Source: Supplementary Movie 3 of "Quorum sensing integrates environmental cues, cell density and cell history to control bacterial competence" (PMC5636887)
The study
The authors study how Streptococcus pneumoniae enters competence, a transient state in which cells can take up external DNA. Competence is regulated by a secreted peptide, CSP, made from the comC gene product. They combine batch cultures, single-cell microscopy and a mathematical model.

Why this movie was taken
It accompanies mixed-strain experiments in which a comC-deficient strain is grown on the same slide as wild-type D39. Here the comC-deficient D39 strain (ADP247), which cannot make CSP, is inoculated without wild-type cells. It carries the late competence gene ssbB fused to gfp (green reports competence) and constitutively expresses a cytoplasmic red fluorescent protein, mKate2 (red identifies the strain). Cells were precultured at pH 6.8, then spotted on a polyacrylamide slide with C+Y medium, pH 7.9. Single panel: overlay of phase contrast, GFP and RFP. The printed clock runs from 0 to 170 min over 18 frames, so about 10 min apart. Scale bar 5 µm.

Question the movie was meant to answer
Does the green competence reporter change in these cells over time when the strain grows alone, and if so, when and where?

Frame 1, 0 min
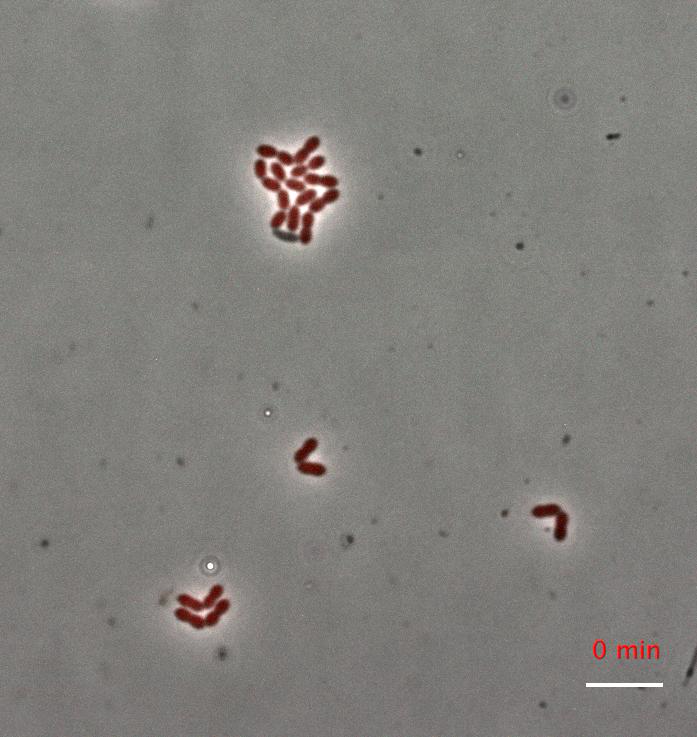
These pneumococci carry the machinery to answer the competence signal but cannot make the signal itself. In wild-type *S. pneumoniae*, ComAB processes and exports the comC product as CSP. CSP activates the membrane kinase ComD, which phosphorylates ComE. ComE then boosts the early com genes, closing a positive feedback loop, and switches on the sigma factor ComX, which drives late genes such as ssbB, whose product protects incoming single-stranded DNA (PMC4927155). Without comC the loop has no peptide to start it, although the rest of the pathway should still respond to CSP from outside. Moving from pH 6.8, which represses competence, to permissive pH 7.9 with no wild-type neighbours therefore tests whether anything other than CSP can turn on ssbB-gfp.

At the start, the cells show no detectable SsbB-GFP, so late competence genes appear off in every group. Nearly all contain mKate2, identifying the strain. They sit as two small pairs, a group of about four dividing cells or diplococci, and a microcolony of roughly 20 cells; the mid-cell constrictions in many indicate ongoing division. One slender body about 2 µm long at the microcolony's edge lacks mKate2 and is paler in phase contrast than its neighbours. It could be a damaged cell that has lost cytoplasm, a variant that has lost the marker, or a different bacterium; a single frame cannot tell.

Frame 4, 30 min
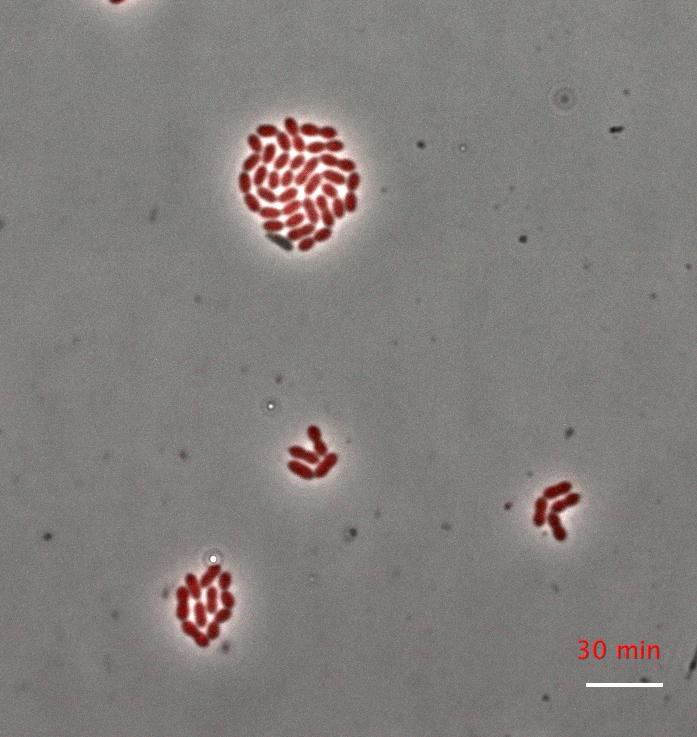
The cells are spending this interval on growth and division, with competence still off. The large microcolony roughly doubles, from about 20 to about 40 cells, and each small pair becomes four elongated, often constricted cells, giving a doubling time near 30 min. The shift to pH 7.9 therefore supports growth, and the absence of detectable SsbB-GFP cannot be blamed on inactive cells. Without CSP, ComD probably stays largely unstimulated, leaving too little phosphorylated ComE to induce ComX and ssbB.

Daughters hinge apart at the division site and swing alongside one another rather than extending a straight chain. As they elongate and push on neighbours, the irregular microcolony fills into a rounded, single-layer sheet.

The slender mKate2-negative body stays about 2 µm long through this interval and does not divide; it is only turned by its neighbours. It still stands out as darker than the medium, so it keeps some dense contents and has not fully lysed. That leaves it either dead or damaged, or alive but not yet growing.

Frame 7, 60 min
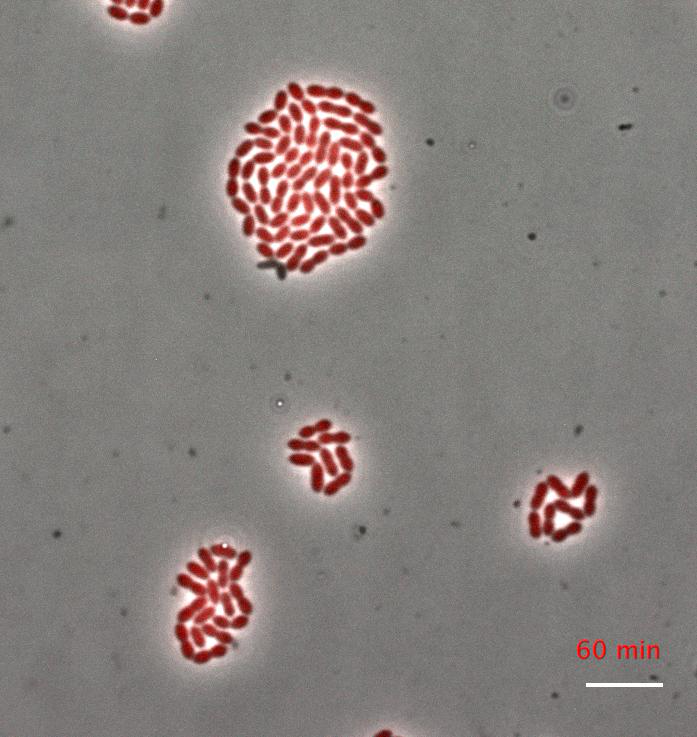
The pneumococci complete roughly another doubling without switching on late competence: the large microcolony grows from about 40 to about 80 cells and the two smallest groups from four to about eight cells or diplococci each, while SsbB-GFP stays undetectable throughout. Crowded and sparse groups behave alike, so packing many responders together does not start the pathway, as expected if no cell releases CSP that could build up locally. Growth itself shows no sign of slowing. The central cells' brighter mKate2 may be partly overlapping glow and phase halo, so it need not mean higher expression.

The mKate2-negative body bends sharply at its middle into a V between 40 and 50 min, much as the tagged daughters hinge at their division sites. It also begins to lengthen, from about 2.1 µm along its axis at 40 min to about 2.7 µm at 60 min. That favours a living, slowly growing cell without the marker over a dead one, although part of the change could be two closely apposed halves opening out.

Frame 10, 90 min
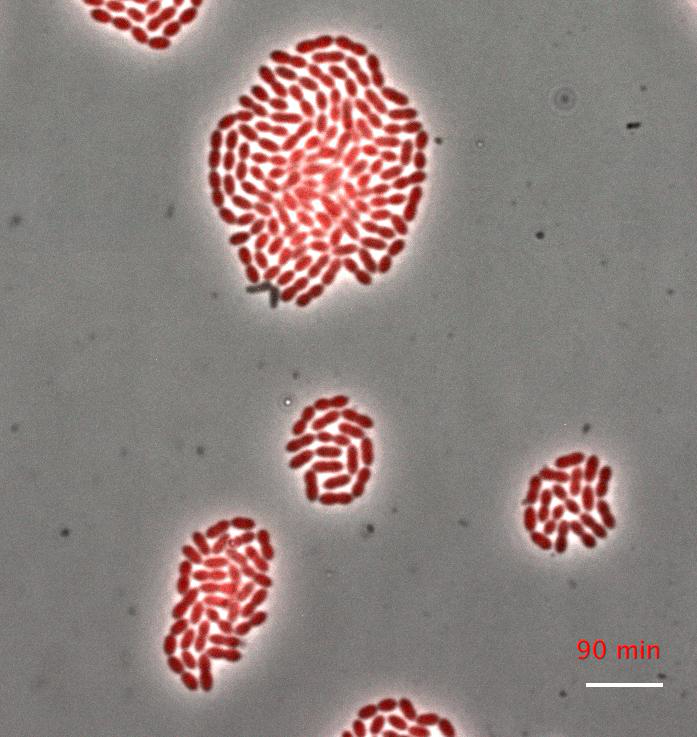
The pneumococci complete a third round of doubling with competence still off. The large microcolony reaches roughly 160 cells, and the two smallest groups go from about eight to between 16 and 20 cells or diplococci each, so the doubling time stays near 30 min. No cell at the centre or rim shows SsbB-GFP. Because GFP is usually stable and is lost mainly by dilution at division, even a brief competence episode between frames should have left a visible trace. The silence therefore points to *ssbB* never having been induced detectably, as expected when ComD has no CSP to sense.

The mKate2 signal climbs most in the interior of the large colony, while rim cells look similarly bright in large and small groups. This fits overlapping glow from neighbours more than a change in expression, perhaps helped by crowded central cells being squeezed slightly out of plane. At the rim, many cells lie along the edge, while uneven local growth leaves notches.

The mKate2-negative V is carried outward by the dividing cells beside it, and both its arms lengthen, taking it from about 2.7 to 3.2 µm. One arm extends freely into open medium, where neighbours cannot be stretching it, so the body is probably alive. It grows far more slowly than the tagged pneumococci and shows no clear new division.

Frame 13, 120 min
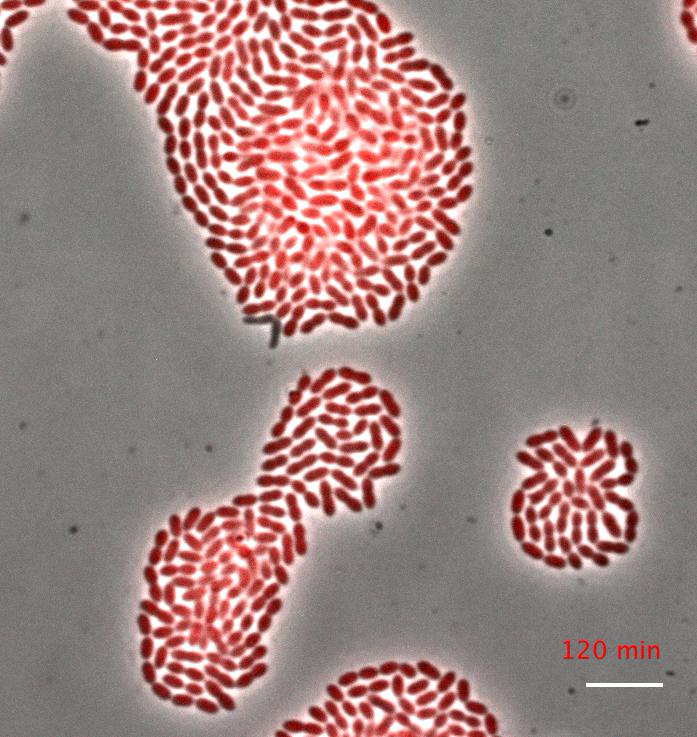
The pneumococci keep dividing until separate microcolonies run into one another, and meeting new neighbours does not switch on competence. The largest colony touches the one beside it by 110 min and merges with it by 120 min. The two smaller colonies below it join through a narrow bridge of cells over the last 10 min. SsbB-GFP stays undetectable in the bridges, interiors and rims. Since the colonies in view all appear to be the same *comC*-deficient strain, contact brings together more potential responders but no source of CSP. Both contact-dependent spread (PMC4927155) and a shared pool of diffusible CSP (PMC6289044) have been proposed for wild-type cells; this silence cannot separate them, because either needs the peptide.

The isolated colony goes from about 30 to about 60 cells, counting each constricted half, so growth is still not visibly slowing. At the large merger, the notch fills and cells on the outer flank line up end to end along the new edge, probably steered by growth pressure behind them. The mKate2-negative V stays at the rim and lengthens to about 4.2 µm, roughly twice its starting length, with both arms extending. It is therefore probably a slow-growing living cell or unseparated pair, and it too shows no SsbB-GFP.

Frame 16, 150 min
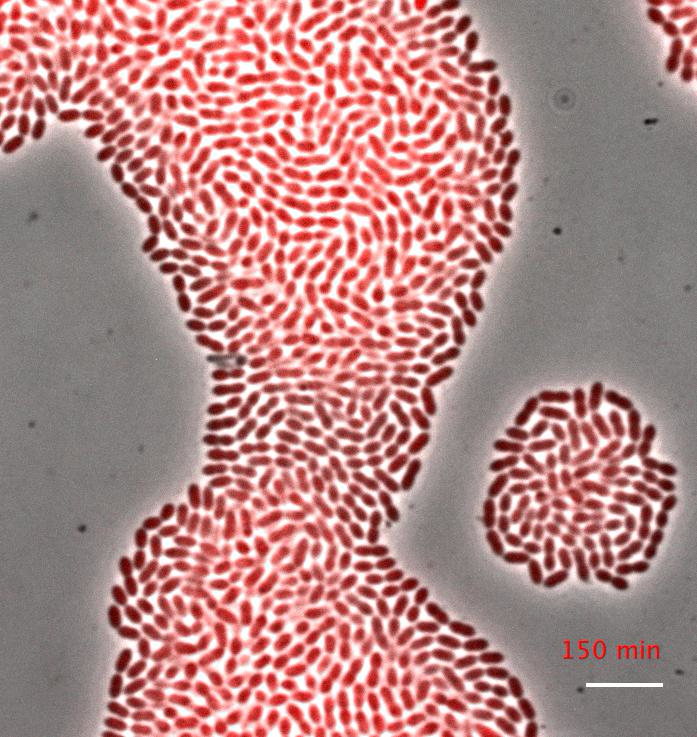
The pneumococci have now fused most of their colonies into one continuous sheet, and competence still stays off. By 130 min the large colony has reached the small one below it, and that group's lower partner has met another colony at the base. The necks then widen as cells divide on both sides. SsbB-GFP remains undetectable throughout, so even hundreds of touching responders do not start the loop without CSP. The isolated colony a few micrometres away is equally silent and again doubles, from about 60 to about 120 cells counting each constricted half, so nutrients are probably not yet limiting.

Where colonies collide, cells along one flank of the neck stack side by side with their poles facing the free edge. Growth from both ends probably compresses the neck, turning elongating cells sideways and pushing them outward. The same squeeze likely folds the slender mKate2-negative cell: about 4.3 µm long at 130 min, it curls into a loop at 140 min and lies folded and pale at the junction by 150 min.

On the large colony's outer rim, one short cell stays undivided while its mKate2 signal rises by about half, well above its rim neighbours. It has probably stopped dividing while still making the constitutive protein, which then accumulates instead of being shared between daughters. It shows no SsbB-GFP, so this is not competence.

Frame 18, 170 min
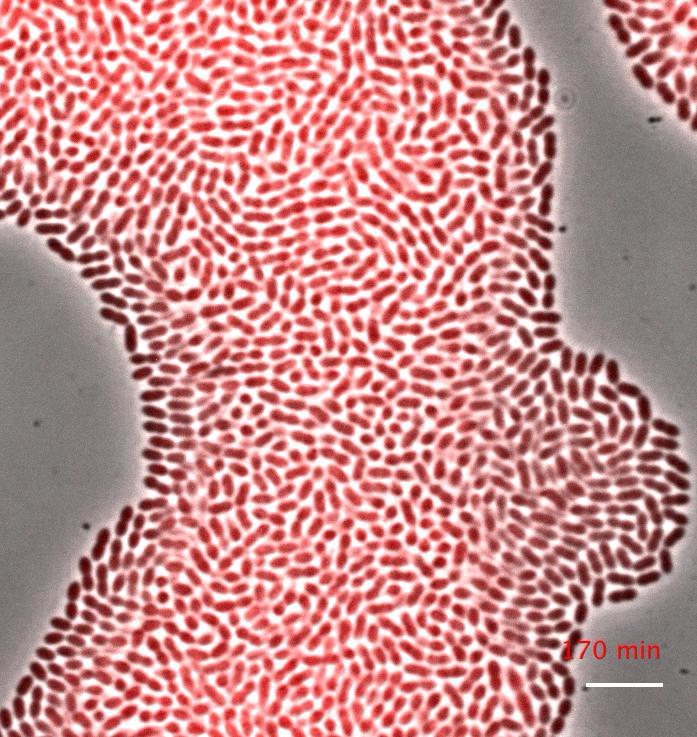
The pneumococci absorb the last isolated colony into the sheet, yet finish the movie with SsbB-GFP undetectable in the new seam, the interior and the rims. Nearly three hours' growth at permissive pH, high density and wide contact therefore do not replace CSP. This silence alone does not prove that the reporter strain can respond. In the study's companion movie, however, the same strain turns on SsbB-GFP by 50 min beside a wild-type colony it does not touch, and a repeat of that experiment agreed (PMC6289044). The missing ingredient here is therefore most likely the peptide.

Division on both sides closes the few-micrometre gap by 160 min, and by 170 min the seam is a broad junction. The sheet's opposite flank also advances about 4 µm in 20 min, so growth remains vigorous. Near the junction some cells now look blurred or overlapping, and many in the neighbouring sheet have short, round profiles, so crowding is probably tipping cells upright or out of plane.

The slender mKate2-negative cell, at the rim at 150 min, is buried several cells deep as neighbours divide and push around it. Only a faint trace remains, probably overlapped by tagged cells, so whether it still grows cannot be told.

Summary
In wild-type pneumococci, exported CSP activates ComD, which phosphorylates ComE. ComE amplifies the early com genes and, through ComX, turns on late genes such as *ssbB*. These cells lack *comC*, so the loop has no peptide to start it. In this movie they grow but never visibly become competent.

From 0 to 90 min, nearly all cells elongate and divide about every 30 min, taking the large microcolony from about 20 to about 160 cells. Daughters hinge at their septa, and mutual pushing packs them into rounded, mostly single-layer sheets. Colonies begin to merge at 110-120 min, form one continuous sheet by 150 min, and absorb the last nearby colony by 160-170 min. Growth shows no obvious slowing: the isolated colony still doubles between 120 and 150 min.

SsbB-GFP stays undetectable whether cells are sparse, crowded or newly in contact. mKate2 looks brighter in the interiors, probably mostly from overlapping glow. One slender mKate2-negative cell is static for 40 min, then bends and lengthens slowly, from about 2.1 µm to 4.3 µm by 130 min, before its neighbours fold and bury it.

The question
No: the reporter does not detectably change at any time or place while this strain grows alone. The movie answers that clearly for visible induction. The 0 min frame shows the starting off state, 60 and 90 min show silence during fast growth, and 150 and 170 min show it at high density and across merged colonies.

The movie has no positive control of its own, but the study's companion mixed-strain movie supplies one. There the same strain, beside wild-type cells it does not touch, shows SsbB-GFP by 50 min, clearly visible over its mKate2 in the same kind of overlay. A later study repeated this result (PMC6289044). The replicate movie of this strain alone also stays off. Together these support a requirement for CSP. Expression much weaker than in those responders could still be missed in an overlay, so separate GFP measurements are needed to exclude it.

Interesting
1. The slender mKate2-negative cell roughly doubles its length in about 90 min, with both arms of its V lengthening and no clear new division, while its neighbours double every 30 min. It may be a pneumococcus that lost the marker and divides poorly, or a different bacterium. I am fairly sure it lengthens, unsure what it is. A membrane stain, a viability dye and species-specific labelling would test this.

2. Cells along the concave neck stack with their poles facing the free edge (150 and 170 min), whereas many along outward-bulging rims lie parallel to the edge. Growth compression may set this order. The pattern is clear, the cause a guess; cell tracking and a mechanical model with measured growth rates could test it.

3. Many cells in the merged sheet have short, round profiles by 170 min. Crowding may tip cells upright, or they may be shorter after division or slower growth. I am moderately sure of the profiles and unsure of the cause. Three-dimensional imaging with a membrane dye and single-cell length tracking would separate these.

4. One rim cell stays short and undivided from 110 to 150 min while its mKate2 rises well above its neighbours'. It has probably stopped dividing but still makes the protein. I am fairly sure of the brightening, less of the cause; a division-ring label would test it.

